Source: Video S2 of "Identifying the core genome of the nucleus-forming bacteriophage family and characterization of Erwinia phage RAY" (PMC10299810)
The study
The authors compare phages that encode chimallin (ChmA), the protein that builds the shell of the "phage nucleus" described in other phages, and use live fluorescence imaging and cryo-electron tomography to study how phage RAY replicates in the bacterium Erwinia amylovora.

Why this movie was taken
It belongs to the live imaging of infected cells. E. amylovora expressing GFP fused to RAY's ChmA (green) from an arabinose-inducible plasmid were placed on agarose pads and infected with RAY at room temperature. Magenta is the membrane stain FM4-64. Single panel, widefield deconvolution microscope. Such time lapses were generally taken 60-90 min after infection, one frame every 4 s for 2 min (31 frames). A white bar is at lower left; the matching figure gives its scale bar as 1 µm.

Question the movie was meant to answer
How does the GFP-ChmA signal behave inside an infected cell over about two minutes, and does it move or change?

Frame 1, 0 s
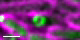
An *Erwinia amylovora* cell infected by phage RAY has apparently gathered ChmA, the phage's shell protein, into a closed compartment in its cytoplasm. GFP-ChmA forms a ring about 0.7-0.8 µm across around a dimmer centre, which is what an optical section through a hollow shell would give. The ring spans most of the cell's width, close to the FM4-64-stained envelope on one side.

In other work, RAY's shell is a layer of chimallin about 6 nm thick that surrounds the phage DNA and separates transcription inside from translation outside, so mRNA must leave and selected proteins must enter. In related phages the wall also keeps out many host nucleases. A tubulin-like phage protein, PhuZ, positions and rotates the shell in several of them; RAY makes its own, as five-stranded tubes, although its shells were reported to rotate only rarely (PMC12908238). Neither DNA nor PhuZ is labelled here.

Some adjacent cells hold weaker, diffuse GFP-ChmA and others almost none, so expression probably varies from cell to cell. The diffuse signal is probably unassembled subunits in cells without a shell, suggesting that expression from the plasmid alone does not build one. A compact bright spot at a neighbouring cell's edge could be an aggregate.

The ring is uneven, brighter on two opposite sides. Those patches may reflect uneven tagged-subunit incorporation, or blur at this near-resolution size, but they could serve as landmarks for telling whether the shell turns, shifts or grows over two minutes.

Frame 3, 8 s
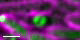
The ChmA shell stays closed and holds its position and its width of about 0.7-0.8 µm over these 8 s, as expected of an assembled lattice rather than a loose cluster of subunits. Its slight shift matches that of the bright spot at the neighbouring cell's edge, so it is probably drift of the field, not transport within the cell.

What changes is the interior: the rounded dim centre narrows into a slanted band between the two brighter flanks. The shell could have tilted slightly, or the focal plane could have moved toward its curved cap. The softer neighbouring envelopes leave a focus change possible.

In related phages, PhuZ filaments rotate the shell at roughly 50 nm/s at its edge, which would carry a patch about 60° around a shell this size in 8 s. Here the bright flanks stay on nearly the same sides, giving no clear sign of such in-plane rotation, although blur-made patches would not reveal it.

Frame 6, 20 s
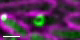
The ChmA shell now appears to be turning in place: over 12 s its two bright patches travel clockwise together, from facing along the cell's length to facing across it. The patch on one flank swings up to the FM4-64-stained envelope while its partner moves to the opposite side, a turn of roughly 70-90°. The surrounding envelopes do not turn, so the whole field or cell is not rotating.

This weakens the idea that the patches come from blur, and rotation, not clear at 8 s, is now the better reading. For this shell, the turn means about 35-45 nm/s at the edge, close to PhuZ-driven rotation in related phages. There, growing filaments push on the shell, and rotation helps distribute capsids around it for DNA packaging. A similar filament system is probably at work here, but PhuZ is unlabelled, and three steps cannot exclude random turning or out-of-plane tumbling.

The dim centre is rounded again, so the shell remains hollow and apparently intact.

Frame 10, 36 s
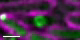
The ChmA shell keeps turning clockwise, so the turn begun after 8 s now looks sustained. The patch beside the envelope swings onto the shell's shoulder by 24 s and then fades, while a patch on the opposite flank brightens and climbs toward the envelope between 24 and 32 s. The dimmest stretch of rim moves the same way at every step, from one flank past the envelope to the other. That is a further 110-135° in 16 s, about 45-55 nm/s at the edge, making more than half a revolution since 8 s with no reversal. Such one-way turning is hard to get from random jostling and is close to the speed of PhuZ-driven shells in related phages, so RAY's own PhuZ is a good candidate, though unlabelled here.

The turn is not perfectly rigid in this plane. A bright patch persists on the side away from the envelope throughout, so some out-of-plane tumbling or changing patch brightness probably adds to it.

By 36 s the rim has dimmed and GFP-ChmA nearly fills the centre, while the width stays about 0.7 µm. The focal plane probably now cuts nearer the shell's curved cap, through axial movement or a focus change; one frame cannot show that the interior filled or the lattice opened. The shell also sits slightly farther from the envelope, by less than 0.1 µm, so it is probably not rigidly anchored there.

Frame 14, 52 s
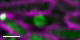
The ChmA shell stays closed while its sustained turn slows almost to a stop. The patch facing away from the envelope holds its side through 44 s, creeps clockwise toward the adjoining flank by 48 s, and then fades, leaving a more even rim at 52 s. That is about 0.1 µm along the rim in 12 s, well below the 45-55 nm/s of the preceding interval. If PhuZ filaments were pushing the shell, they have probably lost contact, weakened or come into balance; tumbling out of this plane could also hide some continuing motion.

The dim centre partly returns by 48 s, so the filling at 36 s was probably a focal or sampling effect. The shell ends close against the envelope again, having shifted only a few tens of nanometres relative to it.

The cytoplasm flanking the shell is nearly free of GFP-ChmA, whereas some neighbouring cells remain diffusely labelled. The shell may have drawn in most tagged subunits, leaving few to exchange or to support rapid growth. Other neighbours without a visible shell are just as dim, however, so low expression in this cell is also possible. No widening is visible.

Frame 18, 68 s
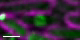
The ChmA shell stays closed and in place, and its in-plane turning looks paused. After the fairly even rim at 52-56 s, GFP-ChmA brightens on the shoulder nearest the envelope by 60 s. The patch is strongest at 64 s and still there at 68 s. Turning at 35-45 nm/s would have carried it about 0.3 µm along the rim in those last 8 s, yet it moves no more than about a pixel. It also brightens where it stands instead of arriving from the neighbouring rim, so slight tumbling through the focal plane or fluctuating signal probably explains it better than steady PhuZ-like driving. Stop-and-go turning remains possible.

The centre fills partly again by 64-68 s, as at 36 s. Because it reopened before, this is more likely a changed optical section than cargo entering or the lattice failing.

The neighbour's bright spot shifts about 50 nm away from the shell, which does not follow, so small movements here are not all shared drift. The shell's width is unchanged, giving no sign of growth.

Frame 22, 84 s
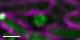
The ChmA shell has settled into a stable orientation, or nearly so. Between 68 and 72 s the bright patch shifts a pixel or two clockwise, from the shoulder near the envelope onto the adjoining flank, and then stays there through 84 s. Turning at 35-45 nm/s would have carried it roughly 70-90° around the rim in those 12 s. Persistence over four frames suggests a real asymmetry in the shell's tagged subunits more than noise. After its long early turn, the shell therefore now mostly rests, with one small step in the same direction, as if any driving force engages only at times or the crowded cytoplasm holds the shell back; PhuZ's part remains untested.

The dim centre reopens at 72 s and remains, further evidence that the earlier filling was a change of optical section. The shell does not widen and stays beside the envelope.

The neighbouring cell's GFP-ChmA brightens in a single frame at 72 s and fades again, as it did at 52 s, perhaps a small cluster crossing focus, with no shell forming there.

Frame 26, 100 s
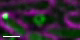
The ChmA shell remains closed and near its resting orientation, so the pause in turning now extends to almost 30 s. Its bright patch stays on the flank it reached by 72 s and creeps clockwise by no more than about a pixel, whereas turning at 35-45 nm/s would have carried it about a quarter turn or more. The patch also dims slightly, perhaps from bleaching or a small tilt. The persistently dim centre and unchanged spacing from the envelope indicate an intact shell held loosely in place, with no measurable growth.

The clearest movement is in the neighbouring cell, where the compact GFP-ChmA spot shifts about 0.2 µm toward the infected cell in small steps while the shell moves slightly the other way. Field drift therefore cannot explain it. An aggregate jostling at the cell's end is plausible, but FM4-64 overlapping one side, if not bleed-through, leaves a membrane-associated cluster or a shifting envelope possible. It shows no hollow centre, so nothing marks it as a second shell.

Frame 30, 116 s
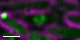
The ChmA shell stays parked in the orientation it reached at 72 s, so this rest has lasted about 44 s. Its brightest GFP-ChmA patch remains on the same flank with no lasting shift along the rim, and the shell keeps its width and its spacing from the envelope. Continuous PhuZ-like driving in this plane is hard to reconcile with so long a pause, but force that comes and goes would fit both this rest and the earlier sustained turn.

The rim facing the envelope fades by 112-116 s, leaving GFP-ChmA in a horseshoe. This probably reflects a slight tilt, or few tagged subunits there near the detection limit. A real breach is unlikely to be resolved at this scale, and no GFP-ChmA visibly spreads into the cytoplasm.

The neighbour's compact spot backs away from the shell by about 0.08 µm, in small steps between 100 and 112 s, while the shell hardly moves. That reversal favours confined jostling of an aggregate or membrane-associated cluster over directed transport.

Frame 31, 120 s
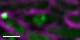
The ChmA shell ends the movie still parked, its rest now about 48 s long. GFP-ChmA concentrates into a more compact patch on the same flank without moving along the rim by more than about a pixel, so a local signal change or slight tilt explains it better than renewed turning. The rim facing the envelope stays faint for a third frame, but the outline keeps its width and no tagged ChmA visibly spills out, so a poorly labelled or out-of-focus stretch remains likelier than a breach.

Over two minutes, the assembled shell apparently turned clockwise through more than half a revolution between 8 and 36 s, slowed, took one small further step, then rested, with little displacement and no measurable growth. One-way turning at about 50 nm/s fits filament pushing, probably by RAY's PhuZ, that then lapsed, better than passive jostling; without labelled filaments, the movie cannot prove it.

The neighbour's compact spot shifts about 0.03 µm back toward the shell, less than a pixel and consistent with confined jostling.

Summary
In an infected *Erwinia amylovora* cell, RAY's ChmA has apparently assembled into a closed shell about 0.7-0.8 µm across. GFP-ChmA marks its rim, with a dimmer centre at 0 s. In other work, RAY's shell encloses phage DNA, and RAY makes PhuZ tubulin filaments, which turn the shell in related phages (PMC12908238); neither DNA nor PhuZ is labelled here.

After 8 s the rim's bright patches and its dimmest stretch move clockwise at every step to 36 s, more than half a revolution at about 50 nm/s at the edge. The turn then slows sharply. From 52 s it looks paused, apart from a pixel-scale clockwise step at 68-72 s, and one patch then holds its flank to 120 s. The centre seems to fill at 36 s and 64-68 s but reopens each time, probably as the optical section changes. The envelope-facing rim stays faint from 112 s, with no visible leakage.

The shell neither grows nor travels measurably. Its signal halves, as does that of diffusely labelled neighbours, while FM4-64 fades too, so bleaching is likelier than disassembly.

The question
GFP-ChmA remains one shell-like structure at the same place in the infected cell. Its outline keeps its width while its brightness pattern changes. It very probably rotates clockwise early, best seen by stepping through 8 to 36 s, then mostly rests, as the 72-120 s frames show.

Persistence, lack of transport and a consistent early sense of turning are clear. The exact angle is not: the shell is only about a dozen pixels across, the pattern does not turn quite rigidly, and one optical section cannot fully separate turning from tumbling. The movie does not identify a motor or show continuous rotation. Elsewhere, rotation of RAY's shell was reported as rare (PMC12908238), and none was seen in an *Erwinia* phage lacking PhuZ (PMC11724907), which fits PhuZ as the driver.

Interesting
1. The cytoplasm beside the shell is nearly free of GFP-ChmA, while some neighbouring cells stay diffusely labelled. The shell may have captured most tagged subunits (low to moderate confidence), but other neighbours without a visible shell are equally dim, so the infected cell may simply have expressed less. Imaging single cells from before infection would tell, and bleaching part of the rim would test exchange.

2. The shell turns for about 28 s and then stops. PhuZ pushing may lapse or come into balance, or host nucleoids and other crowding may hold the shell (low to moderate confidence). The uneven rim supplies the landmarks; followed in fast z-stacks with labelled PhuZ, and with PhuZ disrupted, they would test for driven, stop-and-go turning.

3. A neighbour's compact GFP-ChmA spot overlaps FM4-64 and shifts back and forth by up to about 0.2 µm. It may be an aggregate or membrane-associated cluster (low confidence; bleed-through is possible). Uninfected controls, single-colour controls and DNA staining would distinguish these from early infection.

